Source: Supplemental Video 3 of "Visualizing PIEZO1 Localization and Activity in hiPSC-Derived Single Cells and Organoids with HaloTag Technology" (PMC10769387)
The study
The authors used CRISPR to fuse a HaloTag to both copies of endogenous PIEZO1, a mechanically activated ion channel, in human induced pluripotent stem cells (WTC-11), then differentiated them into several cell types to image the channel.

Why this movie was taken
It is part of the basic description of the tagged channel in differentiated cells. A live PIEZO1-HaloTag neural stem cell is labelled with the JF646 HaloTag ligand (white; reports where PIEZO1 is, not calcium or channel activity). Single panel, TIRF microscopy, which shows only the region near the coverslip. No treatment is stated. Acquired at 10 frames per second for 2 min; the printed clock runs from 00:00 to 02:00 min, and the file has about 360 frames. Scale bar 10 µm.

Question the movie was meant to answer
How is the PIEZO1 label distributed in this cell, and what, if anything, does it do over 2 min?

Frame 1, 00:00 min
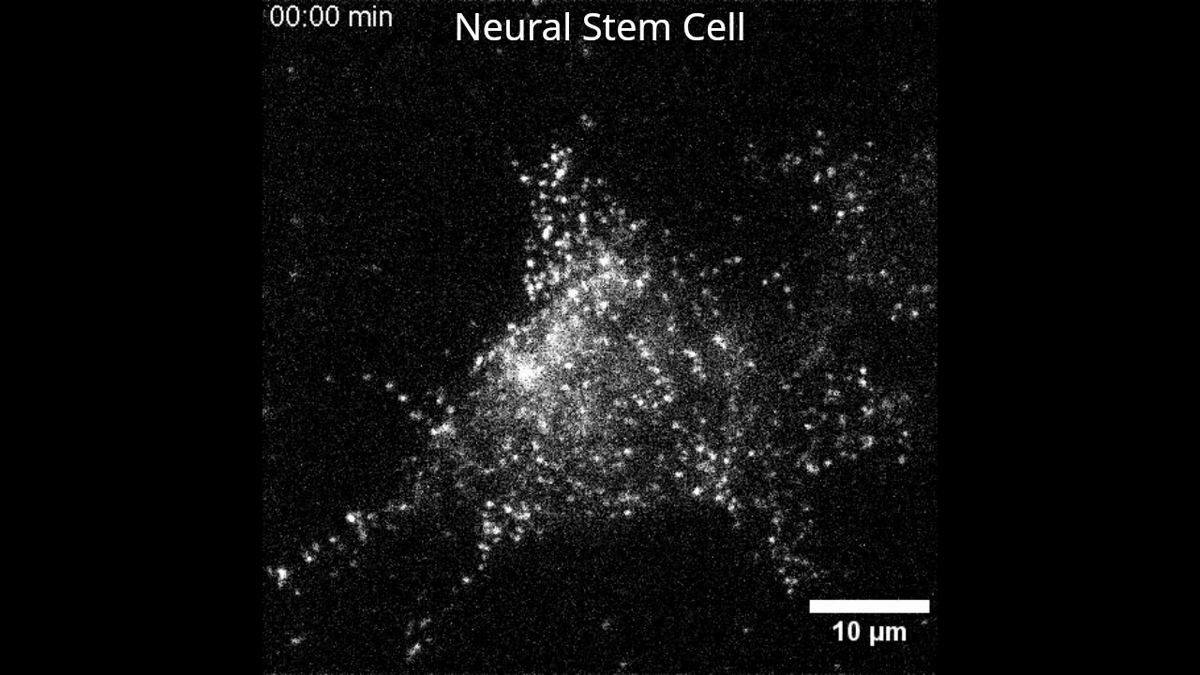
This neural stem cell carries its PIEZO1 at endogenous levels, with a HaloTag fused to both gene copies, so each JF646 punctum marks where channel protein sits and says nothing about whether it is open. PIEZO1 is a three-bladed trimer that curves the membrane around it; from other work, membrane tension flattens the blades and opens a cation pore that admits calcium, and in human neural stem cells traction-driven PIEZO1 activity influences lineage choice (PMC6685976). The movie asks where the channels lie on the adherent membrane and whether they move over two undisturbed minutes.

At the start, the cell distributes PIEZO1 as hundreds of separate puncta across its ventral surface rather than in one patch or along a continuous edge. Puncta crowd into one broad protrusion and string out along a long process with a side branch near its base, a short process, and a stubby process on the side of the thin lamella, so channel protein reaches the cell's extremities. Each punctum could be a single trimer, a small cluster or a vesicle just inside the membrane. The soma adds a diffuse haze with a bright focus near one margin, probably PIEZO1 in secretory or endosomal compartments, although autofluorescence or unbound ligand could contribute. Puncta beyond the lamella probably belong to a neighbouring cell, and a cluster in line with the short process lies near the edge of the field.

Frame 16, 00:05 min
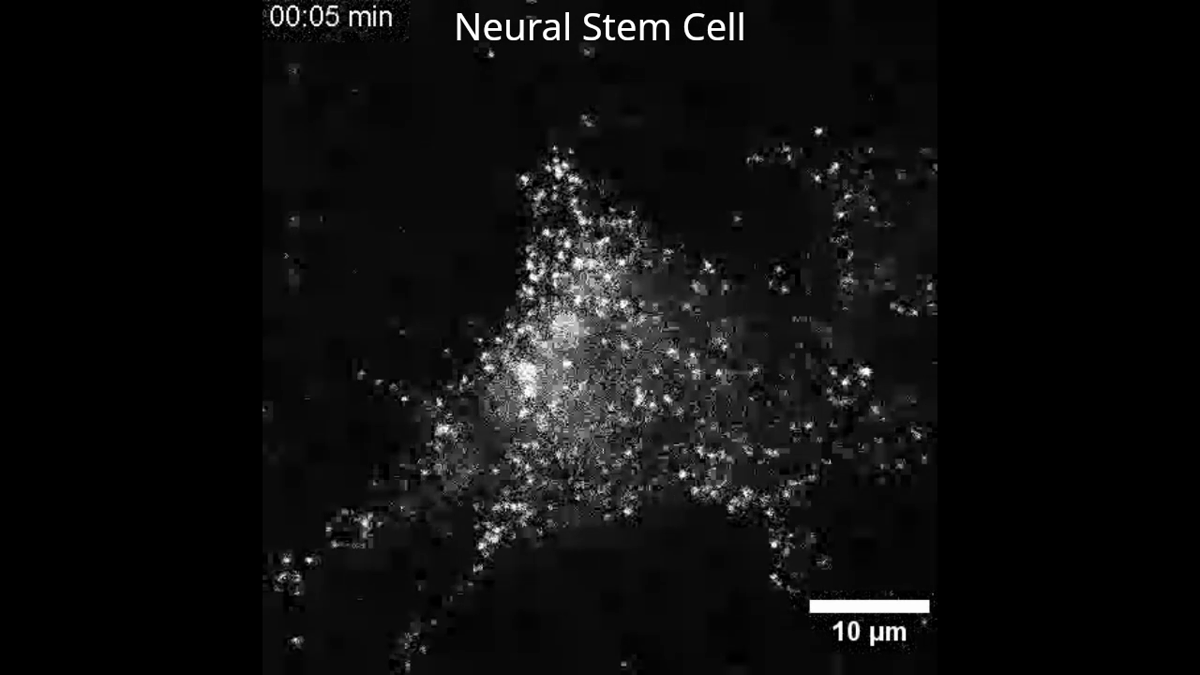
Over five seconds the cell keeps its overall PIEZO1 distribution while most channels rearrange locally. Puncta still fill the broad protrusion, the processes and the ventral soma, but many beneath the soma and along the processes no longer match their starting positions. Isolated specks on the glass stay put, so stage drift is not the cause. Lateral diffusion of channels or small clusters is the likely explanation: in mouse neural stem cells, tagged PIEZO1 diffuses at about 0.067 µm²/s, enough for a typical displacement near 1.2 µm in this time (PMC6685976). Vesicles entering or leaving the thin TIRF layer, or dye blinking, could add to the turnover, and video compression prevents reliable tracking of single puncta.

Some label does not join in. Two puncta of a short row in the lamella beside the soma, a bright spot at the base of the long process and a punctum at the outer corner of the protrusion all keep their places, which suggests tethered channels or docked vesicles. The bright focus at the soma margin also persists, which fits a membrane compartment better than a passing cluster. None of this indicates channel opening.

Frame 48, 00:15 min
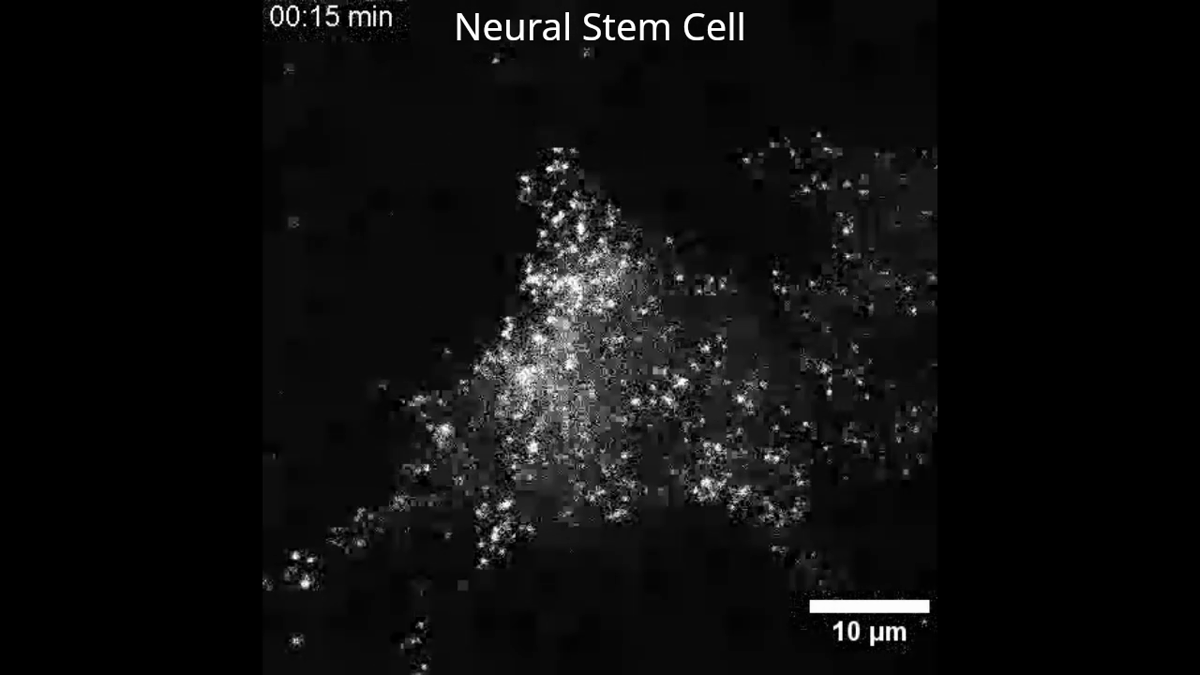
The cell holds its overall PIEZO1 pattern for another ten seconds while most puncta keep changing position, so local turnover continues within a stable outline. Puncta still occupy the protrusion up to its tip, the ventral soma and all the processes, without net flow toward any of them.

A minority of the label is far less mobile. The bright spot at the base of the long process stays in place throughout, as do the two main puncta of the short row beside the soma and the punctum at the protrusion's outer corner. In fibroblasts and endothelial cells, PIEZO1-tdTomato likewise splits into mobile and nearly immobile populations (PMC12820997). Here each site could be a confined channel cluster or a docked vesicle; ligand stuck beneath the cell is a third possibility.

The soma-margin focus also stays where it was, though it looks less compact by the end, and is still probably a membrane compartment. Total label under the cell has fallen to about 86% of its starting level while specks on the glass keep their brightness; JF646 bleaching could explain this without channel loss.

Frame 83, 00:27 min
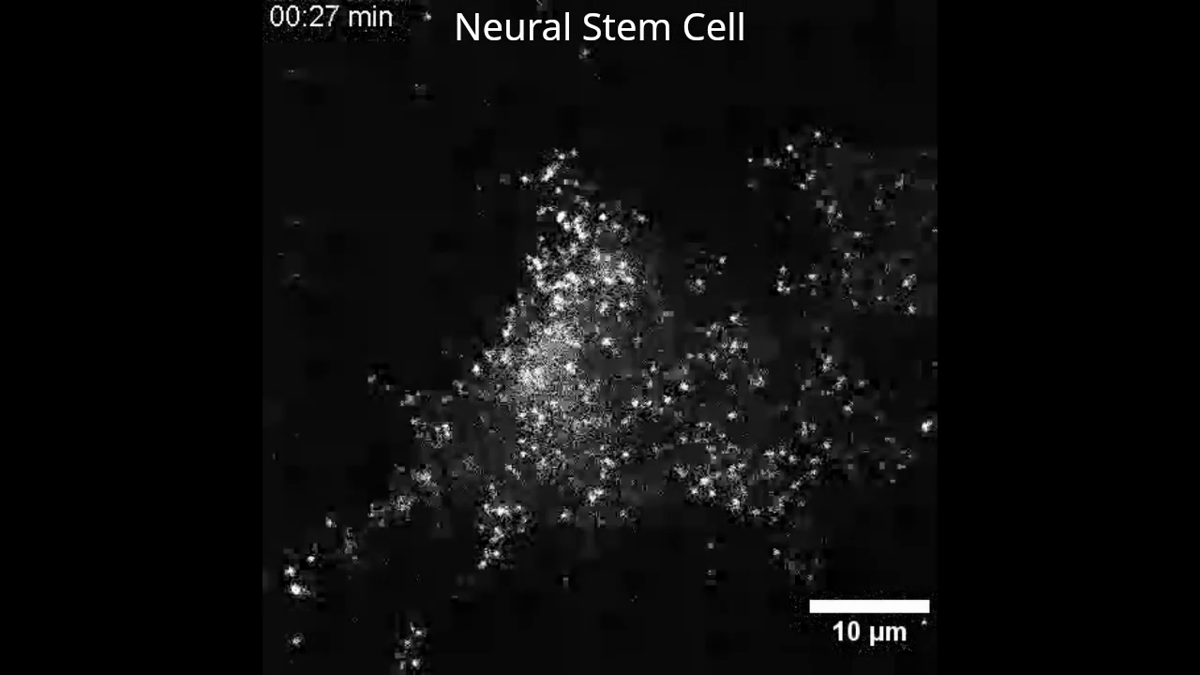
Most PIEZO1 puncta keep exchanging positions across the ventral membrane while the cell's outline holds, with no sustained flow toward the soma or any process. Much of the pattern beneath the soma and protrusion is replaced within a few seconds, whereas specks on the glass stay put. This still fits lateral diffusion of channels or small clusters, with vesicle traffic and dye blinking as possible contributors.

The immobile sites persist against this turnover. The short row beside the soma, the punctum at the protrusion's outer corner and the main spot at the base of the long process are all still in place; a second spot beside that main one fluctuates, so the base looks split at times. Persistence over nearly half a minute, while neighbours leave, argues for tethering rather than slow diffusion alone.

The soma-margin focus varies in shape and ends as a broad haze dotted with puncta, yet its site does not change, as a loosely packed perinuclear or endosomal compartment would look. The stubby lamella-side process still reaches about 9 µm from the lamella. Label under the cell is down by about a quarter, consistent with bleaching.

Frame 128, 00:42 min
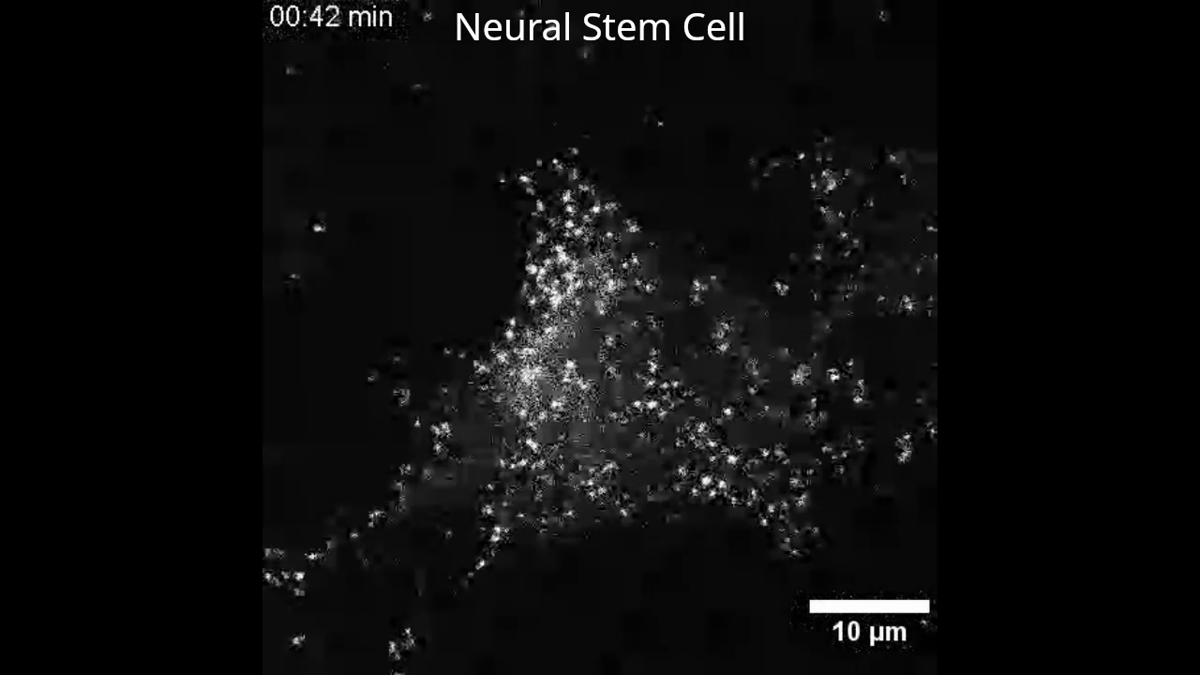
The cell begins to withdraw its stubby lamella-side process. Its labelled end moves back from about 9 µm to about 6.5 µm over these fifteen seconds and its labelled area roughly halves, with puncta disappearing from the tip inward. Retraction of the process is the likeliest reading, although the tip peeling out of the TIRF layer would look the same. The process does not gather PIEZO1 before it withdraws.

Elsewhere channels stay mobile, and one appears to be caught. A punctum in the lamella shifts by a fraction of a micrometre around 27 to 29 s and then stops, holding one place for the rest of the interval while nearby puncta regroup. A diffusing channel or cluster binding to cytoskeleton or an adhesion would do this, as would a vesicle docking. The short row beside the soma keeps its site while a looser group next to it compacts around 37 to 40 s and spreads out.

The spot at the base of the long process and the soma-margin compartment hold position, and the short process keeps its reach. A spot appearing on bare glass, probably stray ligand or debris, warns that not every punctum is PIEZO1.

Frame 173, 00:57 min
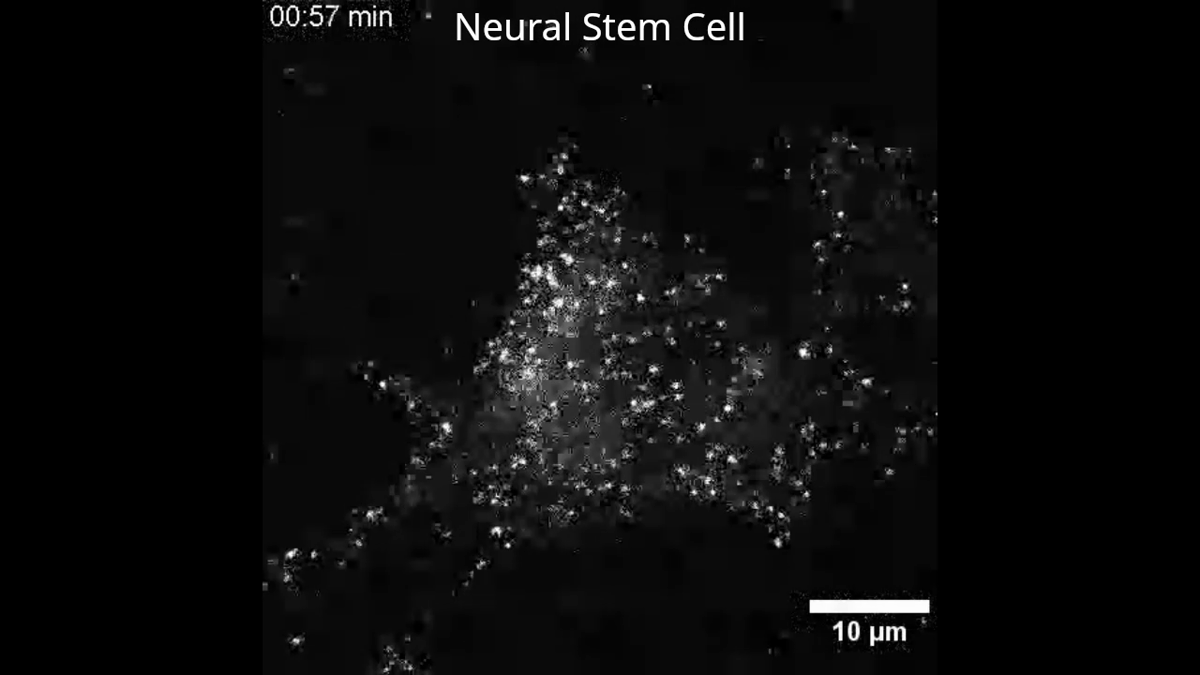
The cell changes two of its edges in opposite ways. The side branch near the base of the long process fills and reaches farther: its dense label extends from about 5 to 8 µm, and its labelled area roughly doubles, from about 47 s onward. Channels diffusing into a thin existing branch, the branch settling into the TIRF layer, or real spreading would each explain this; sparse puncta lay along the same line at the start, so outgrowth is not established. Meanwhile the lamella-side process keeps shortening, now more slowly, to about 6 µm.

The PIEZO1 population stays divided. The short row beside the soma, the recently stopped punctum in the lamella and the bright spot at the base of the long process hold their sites, while puncta around them regroup every few seconds. The short process keeps its reach.

The soma-margin compartment persists but its haze is weaker, and label under the cell has fallen to just over half its starting level, probably through continued bleaching, although material moving deeper could contribute. The spot on bare glass has gone, as loosely attached ligand would.

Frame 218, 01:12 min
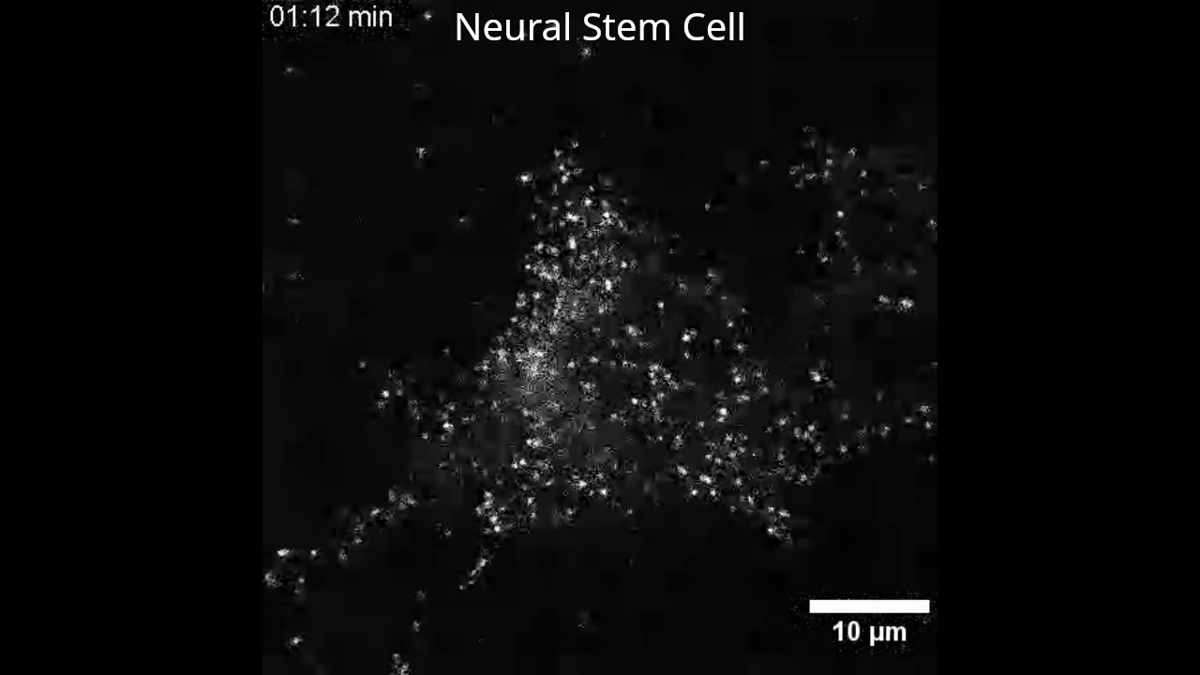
The cell keeps pulling in its lamella side while most channels go on exchanging places. The stubby process shortens slightly further, to about 5.5 µm, and the outer lobe of the lamella loses about a third of its labelled area, leaving sparser puncta there. Withdrawal of the lamella edge fits both changes, though bleaching or partial lifting from the coverslip could thin the lobe.

The side branch loses its outermost puncta by 60 s and becomes a looser scatter, but it stays fuller than in the first half minute. Changing occupancy, a modest change in its shape, or both would explain this. The short process keeps its reach and carries a file of puncta.

Beside the soma, one end of the short row holds its place throughout, while its middle member weakens from about 69 s. Only part of the site loses label, as partial release or bleaching of a few tethered channels would allow. The stopped punctum in the lamella, the main spot at the base of the long process and the punctum at the protrusion's outer corner all remain.

The soma-margin compartment persists, while haze over the central soma has faded, consistent with bleaching or less label near the coverslip.

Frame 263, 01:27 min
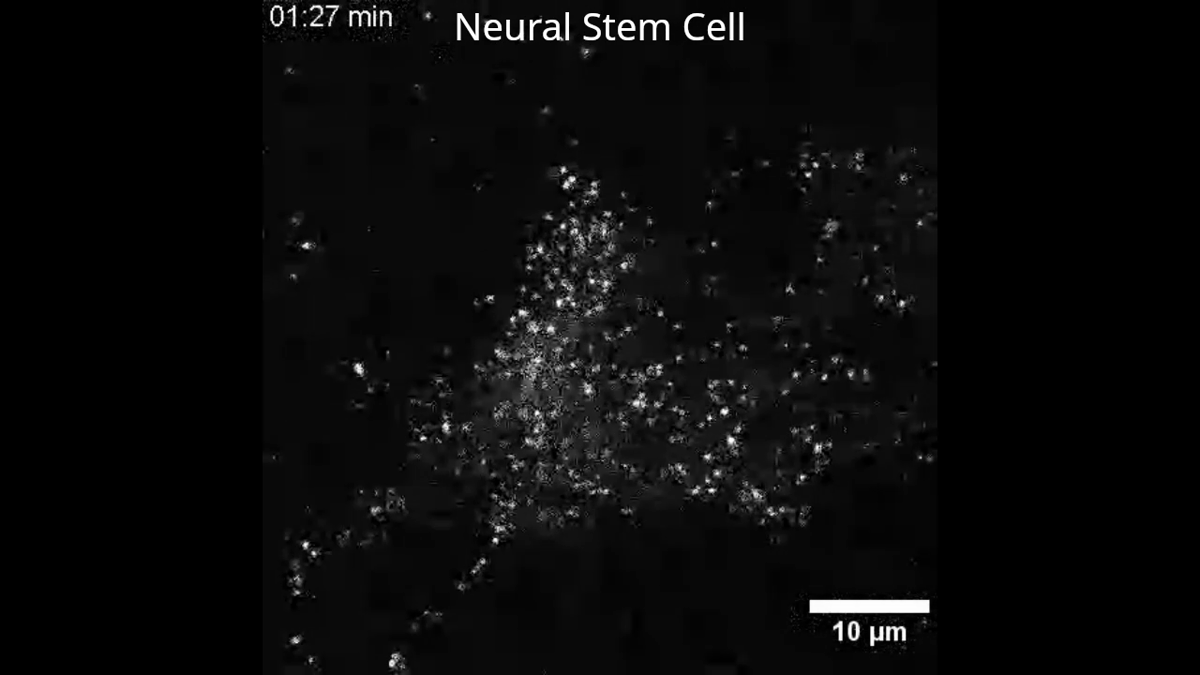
The cell releases one corner of its broad protrusion. A punctum that had sat at the outer corner since the start disappears at about 74 s, and the margin beside it then withdraws by about 3 µm within some ten seconds, narrowing the protrusion without shortening its tip. An adhesion letting go and the edge recoiling would give this order, but no adhesion marker is present and the punctum's role is a guess.

The lamella-side process shortens only slightly, to about 5 µm. The side branch fills again and by the end reaches 9 to 10 µm, so the cell loses ventral contact at the protrusion and lamella while holding or gaining it beside the long process.

Most channels keep exchanging places. One end of the row beside the soma and the stopped punctum in the lamella stay fixed, while the middle of the row remains weak.

The short process retains its file, and puncta now appear in the gap between its end and the cluster near the field edge. That favours one longer, sparsely labelled process, although a neighbour's process could also lie there. The soma-margin compartment remains but is dimmer, consistent with bleaching.

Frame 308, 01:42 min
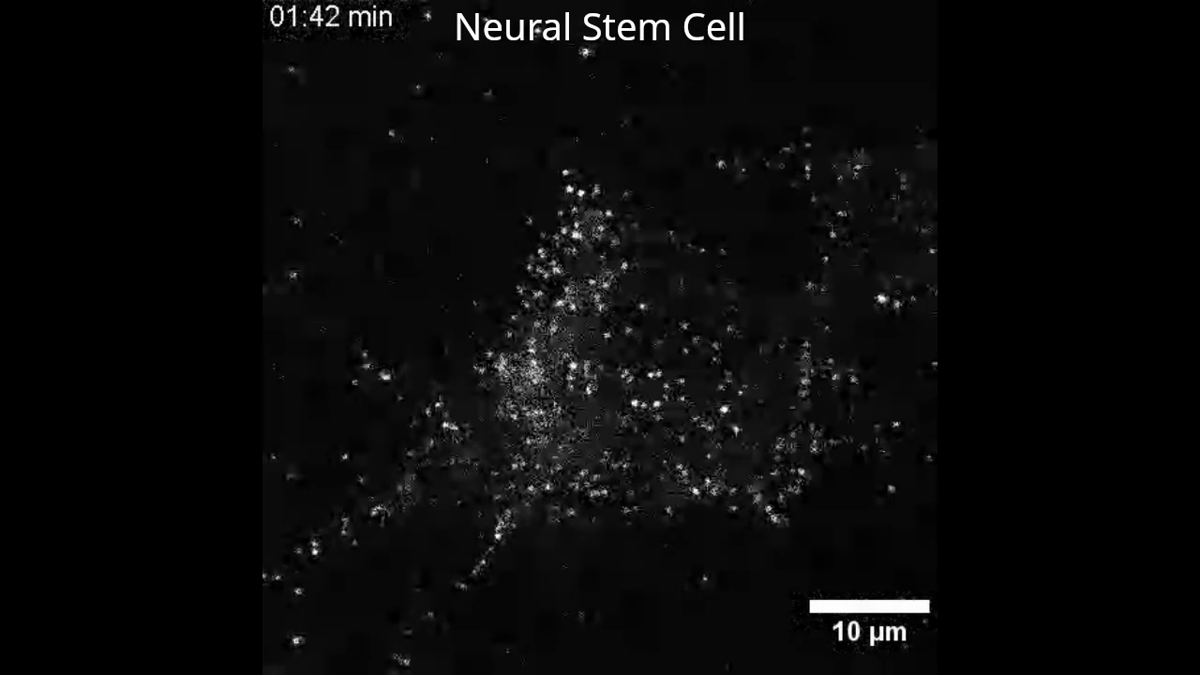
The cell remodels its edges while keeping two PIEZO1 populations. Beside the long process, the side branch broadens into a fan of puncta, and label starts to fill the notch between the branch and the long process. Puncta spreading over new ground on both flanks fits a thin sheet of membrane advancing or settling onto the coverslip better than channels entering a fixed branch. The lamella-side process shrinks to about 4 µm.

Most channels still exchange places, but the row beside the soma is again bright along its whole length, so its site has been refilled rather than lost. The punctum farther out in the lamella stays put, and a punctum between the soma and the protrusion shifts slightly, stops at about 96 s and then holds its place. Tethering to cytoskeleton or adhesions, or vesicle docking, could stop it; the label cannot distinguish them.

Puncta again occupy the far part of the long process, which already reached the field edge at the start, so this is not outgrowth. The short process keeps its file. The soma-margin compartment remains, while label under the cell is down to about a third, consistent with bleaching or loss from the TIRF layer.

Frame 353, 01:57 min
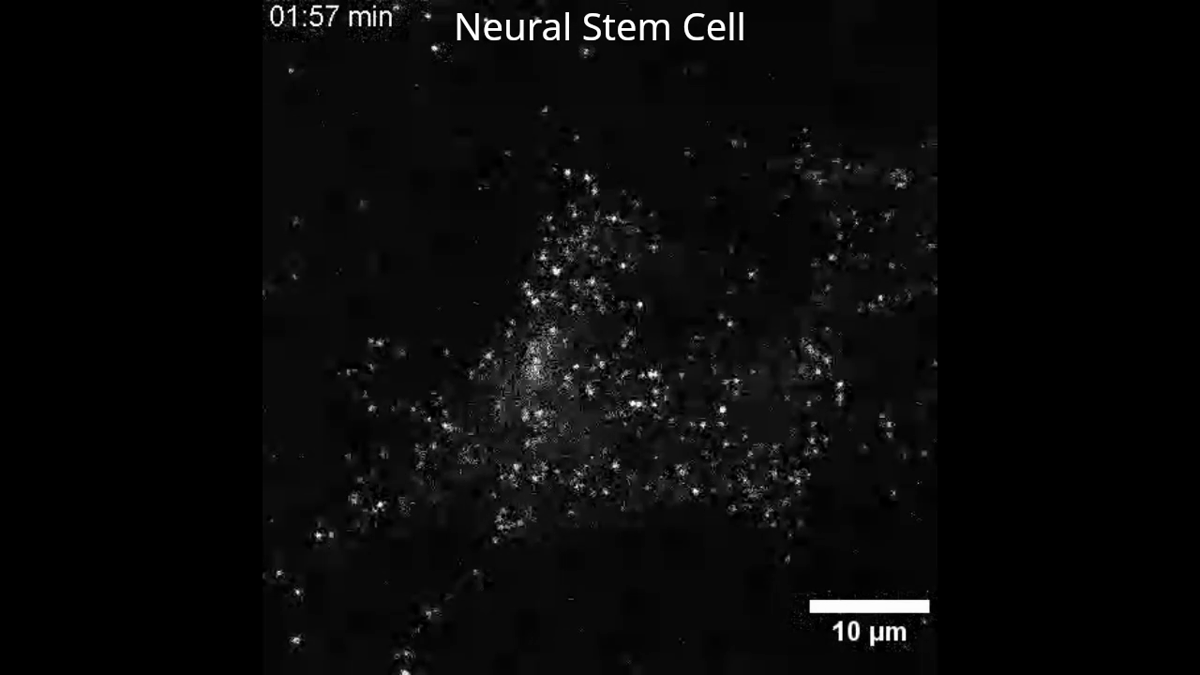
The cell spreads into the notch beside the long process while its opposite margin empties. Labelled area in the notch about doubles, to roughly 15 µm², joining the fan-like branch to the long process. The outer lobe of the lamella keeps only scattered, isolated specks, and the lamella-side process stays short. Advance on one side and withdrawal on the other fit a cell shifting its contact with the coverslip, though two minutes cannot establish migration.

A set of puncta stays in place while surrounding channels exchange positions: the row beside the soma, a second group next to it, the punctum facing the lamella and the one toward the protrusion. Tethering or docked vesicles remain possible, and stuck ligand beneath the cell cannot be excluded. At the lamella's far side, puncta gather from about 110 s and are looser by 117 s, as mobile channels could.

The short process loses most of its file from about 105 to 112 s, keeping a cluster at its base. By 117 s, sparse puncta line up from there toward the field edge, which fits one longer, thin process with changing channel occupancy, though part of it may lift from the TIRF layer. The soma-margin haze is patchier and dimmer.

